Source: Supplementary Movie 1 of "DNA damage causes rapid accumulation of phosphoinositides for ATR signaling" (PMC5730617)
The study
The authors damage DNA in cultured mouse and human cells with a focused UV laser, a UV lamp or chemicals, and test what phosphoinositide lipids in the nucleus do in the response, using lipid-binding protein domains sent to the nucleus.

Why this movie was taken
It is part of the basic description of how a lipid probe behaves around local laser damage. A live mouse embryonic fibroblast expresses 3xNLS-PLCδPH-EGFP (green), a PIP2-binding domain with three nuclear localization signals. The probe also labels nucleoli, a known feature of proteins carrying this signal. In these experiments nuclei are sensitized with Hoechst 33342. A 355 nm laser (15 nW at the objective back aperture, 500 ms) is applied at time zero. Single panel, confocal, 60x oil objective; the printed clock runs from -18.7 to 41.0 s, about 0.27 s per frame. A white arrow is drawn, presumably at the targeted spot; the scale bar length is not given for the movie.

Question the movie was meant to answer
Does the probe's fluorescence in the nucleus change after local UV laser irradiation, and if so where, when and in which direction?

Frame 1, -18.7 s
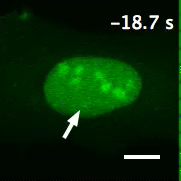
The fibroblast has packed a PIP2 sensor into its nucleus and is still undamaged, 18.7 s before the laser fires. The sensor is the PH domain of PLCδ, which grips the headgroup of PI(4,5)P2 (and, in other work, soluble IP3). Its three localization signals engage importins, which carry it through the nuclear pores, so the nucleus stands out sharply from a cytoplasm holding only a faint residue. A small bright patch at the cell margin is probably probe bound to plasma-membrane PIP2, though one frame cannot show that.

Inside this smooth, oval interphase nucleus, the probe fills the nucleoplasm fairly evenly and concentrates in about seven nucleoli. The nucleolar signal probably reflects the basic localization sequences sticking to RNA-rich nucleoli, so it should not be read as a map of PIP2. The even nucleoplasmic pool probably mixes freely diffusing probe with probe briefly held by nuclear lipid, much of which is thought to lie outside classical membranes.

The 355 nm pulse will excite Hoechst on the DNA and create local lesions, including strand breaks. The arrow marks nucleoplasm near the nuclear edge, away from the prominent nucleoli, where the probe shows no special enrichment or depletion yet. That is the baseline: later gain could mean recruitment, while loss could mean release or simple bleaching.

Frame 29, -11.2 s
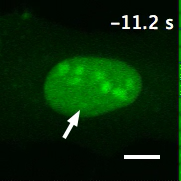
The nucleus holds its probe at a steady state: over these 7.5 s before the laser, the nucleoplasmic pool, the nucleoli and the nuclear outline all stay essentially as they were. At the arrow, probe neither gathers nor thins out.

A steady picture does not mean still molecules. A protein of roughly 50 kDa that diffuses freely would cross much of the nucleus in seconds, so the even signal is probably kept up by constant mixing and by brief binding that balances release. Imaging alone costs the nucleus less than 1% of its signal over this time, so a sudden or local change after the pulse could not easily be blamed on the scanning light. It could still come from bleaching by the pulse itself.

The small patch at the cell margin stays in place but dims by about a tenth, far more than the nucleus. A membrane fold or ruffle that is flattening or slipping out of the focal plane would do this, as would probe leaving it; neither proves PIP2 binding.

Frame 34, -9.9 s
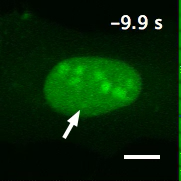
The nucleus is still at its undamaged steady state: over these 1.3 s the probe's nucleoplasmic pool, its nucleoli and the region at the arrow do not change beyond the small flicker of a fast, noisy scan. Nucleoli differ slightly in apparent shape from one moment to the next, but none grows, fuses or moves in a sustained way, as expected for structures that usually rearrange over minutes or longer.

This short stretch is useful mainly as a measure of noise on the timescale at which early damage responses begin. In other work, PARP1 activation and the arrival of the first repair factors at laser-damaged chromatin take about a second to several seconds. Any probe gain or loss after the pulse should therefore count as a response only if it exceeds this flicker and persists over successive scans.

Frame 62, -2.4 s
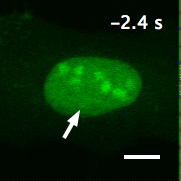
The nucleus reaches the last seconds before the pulse with its probe distribution unchanged. Nucleoplasm, nucleoli and the region at the arrow keep the same relative brightness, and the nucleus neither shifts nor changes outline. Import, leakage, diffusion and brief binding of the PLCδ PH domain therefore still appear to balance. About 16 s of repeated scanning has cost the nucleus only about 1% of its signal and provoked no local change in a Hoechst-sensitized nucleus, so the imaging light alone is probably not setting off a visible response.

The cell margin is more active. The small patch there keeps fading, losing about another fifth since -9.9 s, and is more spread out, with a faint thin projection beside it. The loss is steady over many scans and much larger than in the nucleus, so it is real. Fibroblast ruffles and filopodia remodel within seconds, so a fold flattening or moving out of the focal plane is the likeliest cause. It cannot be read as a change in PIP2, and because it precedes the pulse it is not a response to damage.

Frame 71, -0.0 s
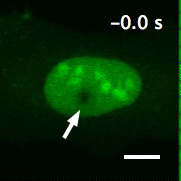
The UV pulse has reached the nucleus. Within the last 0.3 to 0.6 s, probe fluorescence collapses in a small spot of nucleoplasm a little inward of the arrow tip, to about a third of its former level at the centre, with a softer dim rim around it. The dark core is already present one scan earlier, at -0.3 s, and deepens and widens by zero, so the 500 ms exposure probably spans these scans and ends near time zero.

The likeliest cause is direct bleaching of EGFP, which absorbs weakly near 355 nm. The blurred rim fits bleached probe mixing outward with intact probe during the exposure. The imaged section of the nucleus loses about 4% of its total signal, which simple redistribution of probe within the plane would not do. Real release of the PH domain from nuclear PIP2 could contribute, but these scans cannot separate the two. Hoechst-bound DNA there is probably now carrying lesions, although nothing here reports them.

The nuclear outline and the nucleoli hold, so the nucleus has not visibly ruptured or collapsed. If bleaching is the whole story, freely mobile probe should refill the spot within seconds.

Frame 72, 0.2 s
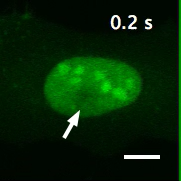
The nucleoplasm is already mixing intact probe back into the irradiated spot. Within about a quarter of a second the core rises from roughly a third to 60% of its former level, leaving a shallower, broader dim zone, while the total signal of the section barely changes. A deficit that softens and spreads without a net gain is what diffusion predicts: bleached molecules move out as fluorescent ones move in. It supports the reading that the pulse mainly bleached mobile probe, and argues that most of the local PLCδ PH domain is free or only briefly bound.

The target remains dimmer than its surroundings, so it shows no net accumulation yet. The first local gain appears elsewhere: a tiny focus between the dim zone and the nuclear edge stands out from its immediate surroundings, where none was visible a scan earlier. It could be chromatin that caught stray UV and is already holding probe. It could also be Hoechst itself, because UV converts some of the dye to a green-emitting form that mimics recruited GFP (PMC6392149, which used far higher laser power). The nucleoli keep their positions and brightness, and the nuclear outline holds.

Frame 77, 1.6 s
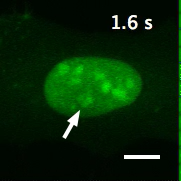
The nucleus now gathers probe signal at the irradiated site: loss has turned into local gain. A faint focus appears within the dim zone by about 0.5 s and strengthens scan by scan. By 1.6 s it is an irregular patch brighter than the undamaged nucleoplasm and, at its best point, approaching the weakest nucleoli. Around it the nucleoplasm is still about 15% dim, because the bleached molecules have spread outward but not yet evened out. The tiny focus nearer the nuclear edge reached its contrast by about 1 s and holds it.

Mixing or dark-state recovery could only restore the old level, so this overshoot points to new binding or retention. Green-emitting photoconverted Hoechst is a known mimic, but it should be made during the exposure, whereas this patch climbs from a dark core afterwards; it is a weaker explanation here than for the tiny focus.

The PH domain may be finding PIP2 newly exposed, concentrated or made at damaged chromatin. However, the basic localization signals could instead stick to poly(ADP-ribose), a charge-driven binding that gathers other basic protein segments at laser damage (PMC4560800). A PH domain unable to bind PIP2, with the same signals, would help separate these. The nucleoli hold their places, arguing against a focus shift.

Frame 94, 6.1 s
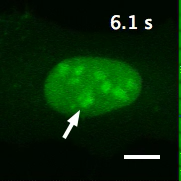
The damaged site keeps capturing probe: between 1.6 and 6.1 s the irregular patch brightens and fills out until its core matches the brighter nucleoli. The core has done nearly all its rising by about 5 s, while the flanks are still filling. This persistence over many scans strengthens the case for real recruitment, since mixing or recovery of bleached EGFP would stop at the original level.

The patch stays in place as it enlarges, so the probe is probably held by sites anchored to damaged chromatin. The rise, with a time constant of two to three seconds, could reflect binding sites still being made or exposed. Supply may also limit it, because the nucleoplasm around the patch is still 5 to 10% dim. Known poly(ADP-ribose) synthesis would fit this pace as well as a local PIP2 change, so timing cannot choose between them.

The nucleoli nearest the site lose about 5% of their signal relative to distant nucleoplasm, and the farthest do not change. Bleached probe has therefore probably swapped into the nearer ones, which means nucleolar probe exchanges within seconds. The tiny focus nearer the nuclear edge persists.

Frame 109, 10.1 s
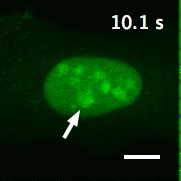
The damaged site is still filling, but now at its flanks: from 6.1 to 10.1 s the core stays about as bright as the stronger nucleoli while the rest of the patch keeps brightening, so the site as a whole gains more probe. The steady core probably reflects capture balanced by release, because the nucleoplasmic pool mixes quickly, but only bleaching the patch again would show whether its molecules still exchange.

The patch does not drift, but it broadens. Part of this is bleached probe clearing from the surroundings, which return to nearly their original level over these seconds. Broadening remains after allowing for that, so binding sites at the edge probably fill or form later than those at the centre. Relaxing chromatin or poly(ADP-ribose) spreading from the lesions could do it, as could a local PIP2 change.

The nucleoli near the site recover part of the signal they lost, as expected if bleached probe is swapping back out of them. They are therefore not giving up probe to the site in any lasting way.

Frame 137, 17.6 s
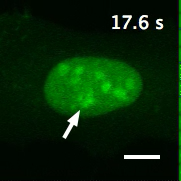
The damaged site has reached its plateau. The patch gains a little more until about 12 to 13 s, mostly at its flanks, and then holds; at 17.6 s it stands almost 50% above the distant nucleoplasm, against about 44% at 10.1 s. It looks more lobed in this scan, but single scans vary that much, and its average level has not fallen. Capture and release therefore appear balanced, with no net loss of binding sites so far.

The lobes are probably a property of the chromatin beneath, since a protein diffusing freely within the patch would smooth them out. Mouse nuclei carry dense, Hoechst-rich chromocenters, which might take more of the UV damage than the chromatin between them.

The nucleoli serve as a built-in control: they stay in place and keep a steady ratio to the nucleoplasm, so the focal plane has not shifted. The nucleoplasm around the patch has returned to its original level relative to the rest of the nucleus, so the bleached probe is now well mixed. Whatever still holds the patch above it is retention and not the aftermath of bleaching.

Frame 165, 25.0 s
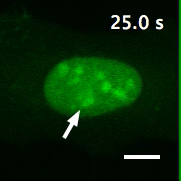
The damaged site now begins to let go of its probe. The plateau lasts until about 20 to 21 s; then the patch declines steadily, and by 25.0 s it has given back roughly an eighth of its gain over the nucleoplasm. The nucleoli keep their ratio to the nucleoplasm over the same scans, so general bleaching or a focus shift does not explain a loss centred on the patch.

The gain took only seconds, whereas this loss starts late and runs slowly. Given fast mixing, its pace probably follows the shrinking of the binding sites and not diffusion away. PARG trimming poly(ADP-ribose), or a local PIP2 pool being used or dispersing, would both fit.

The core loses most while the flanks hold better, so the patch flattens into a softer form with a lobe reaching toward the nuclear interior. That lobe was already part of the patch as it filled, so it is not a new haze. The flattening could mean that damaged chromatin is relaxing and carrying sites outward, or simply that the most heavily damaged centre empties first; brightness alone cannot separate these.

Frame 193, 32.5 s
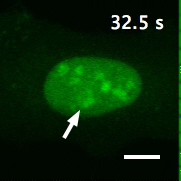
The damaged site keeps losing probe slowly: from 25.0 to 32.5 s its level falls from about 43% to 39% above the distant nucleoplasm. The change is small beside the flicker of single scans, but it runs in one direction over the whole interval while the nucleoli hold their ratio. The patch nevertheless keeps about four fifths of its peak gain and ends as a lobed core that is weaker than the brightest nucleoli and stronger than the faintest.

If bound probe still exchanges quickly, this means that most binding sites outlast the initial burst, whether they are local PIP2 or poly(ADP-ribose) not yet trimmed. The core again loses more than the flanks, so the patch keeps flattening without growing clearly wider. Sites lost first from the centre would explain that as well as sites carried outward on relaxing chromatin.

The nucleoli and nuclear outline hold, so the nucleus shows no wider disturbance.

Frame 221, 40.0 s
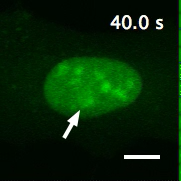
The damaged site still holds a clear surplus of probe 40 s after the pulse, and its loss is slowing. Over these last 7.5 s the patch falls only from about 39% to 38% above the distant nucleoplasm, less than half the pace of the previous interval. The lobed core stays in place, below the brightest nucleoli.

The response therefore has three phases: capture within seconds, a plateau of several seconds, then a slow and slackening loss that has so far returned only about a quarter of the gain. The remnant probably marks binding sites still attached to irradiated chromatin, with loose probe exchanging around them. Had the sites all vanished, fast mixing should have evened out the patch. Photoconverted Hoechst fixed on the DNA could add a constant share to what remains.

For the PLCδ PH domain, the net local effect over this recording is thus gain and not loss, after a brief dip best explained by bleaching. Whether it reports PIP2 or basic signals held by poly(ADP-ribose) remains open; a PARP inhibitor or a PH domain unable to bind PIP2 would test this, and Hoechst-stained cells without the probe would test the dye.

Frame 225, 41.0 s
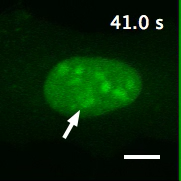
The nucleus ends the recording with its damage response unresolved: over this last second the irradiated site does not measurably change, and it keeps about three quarters of the probe it gained, as a lobed patch weaker than the brightest nucleoli. The nucleoli flicker from scan to scan but neither move nor give up probe, and the tiny focus nearer the nuclear edge is still there.

In this one cell, the site loses probe signal during the pulse, gains it within seconds, holds it to about 20 s and then gives back only part. The 41 s recording cannot show whether the remnant later disappears. PARG trimming of poly(ADP-ribose) and chromatin repair often run over minutes in other work, so binding sites could well remain now and fade later. The sustained local gain is best explained by retention at damaged chromatin, but this movie does not identify what holds the probe there.

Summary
This fibroblast nucleus holds a mobile PIP2 probe that mixes through the nucleoplasm and concentrates in nucleoli, probably through its basic localization signals. From -18.7 to -2.4 s import, mixing and brief binding appear balanced, with only about 1% loss of nuclear signal and no focus at the target. The pulse, visible from -0.3 s, cuts fluorescence in a small spot to about a third, most likely by bleaching EGFP. By 0.2 s the deficit is shallower and broader with no net gain, as diffusion predicts; a dim ring then takes about 10 s to even out. A focus appears at the target by about 0.5 s and exceeds the surrounding nucleoplasm by 1.6 s. Its core is full by about 5 s, while its flanks fill until about 12 s. The patch then holds to about 20 s at nearly 50% above distant nucleoplasm, and afterwards loses about a quarter of its gain by 41.0 s. Because loose probe mixes within seconds, the patch probably persists through binding sites anchored at irradiated chromatin. The nucleoli and nuclear outline stay in place, arguing against a focus shift or nuclear collapse.

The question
Yes: probe fluorescence changes at the irradiated spot, just inward of the arrow tip. It falls at -0.3 to 0.0 s, is recovering at 0.2 s, rises above the nucleoplasm by 1.6 s, is strong at 6.1 and 10.1 s, peaks at about 12 to 20 s and is still clearly raised at 25.0 and 41.0 s. Comparing -2.4 with 17.6 s shows the gain most plainly. Elsewhere, distant nucleoplasm loses about 5% in the first 12 s, faster than before the pulse. That fits bleached probe mixing in and some probe being drawn into the patch. Nucleoli near the site dim by about 5% and mostly recover. The movie answers where, when and in which direction for this one cell. It does not show that PIP2 causes the gain. Localization signals binding poly(ADP-ribose) could do the same. Hoechst converted by UV to a green-emitting form is a known mimic (PMC6392149, at much higher laser power), though a rise over seconds from a dark core fits it poorly. No control probe or dye-only cell is shown.

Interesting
A small second focus appears between the target and the nuclear edge at 0.2 s, before the main patch. It reaches its contrast by about 1 s and keeps it to 41.0 s. I am confident it is real and absent before the pulse, less so of what it is. Its quick, flat course differs from the main patch, so it may be photoconverted Hoechst in a chromocenter that caught stray UV, or a small damaged site that filled quickly. Irradiating Hoechst-stained cells without the probe, and imaging a strand-break marker, would test this.

The patch broadens as it fills and flattens as it fades, because the centre fills first and also loses most. I am confident of this after allowing for the bleached surroundings, not of its cause. Sites may spread as chromatin relaxes, or the most damaged centre may simply lead. Photoactivated histone H2B, with and without PARP inhibition, would show whether the chromatin moves.

The patch fills in seconds, holds and then empties slowly and incompletely. I am confident of this asymmetry. Binding sites may form quickly and disappear slowly. Bleaching the patch at 10 and 40 s would measure exchange; PARG inhibition and a PH domain unable to bind PIP2 would help identify the sites.

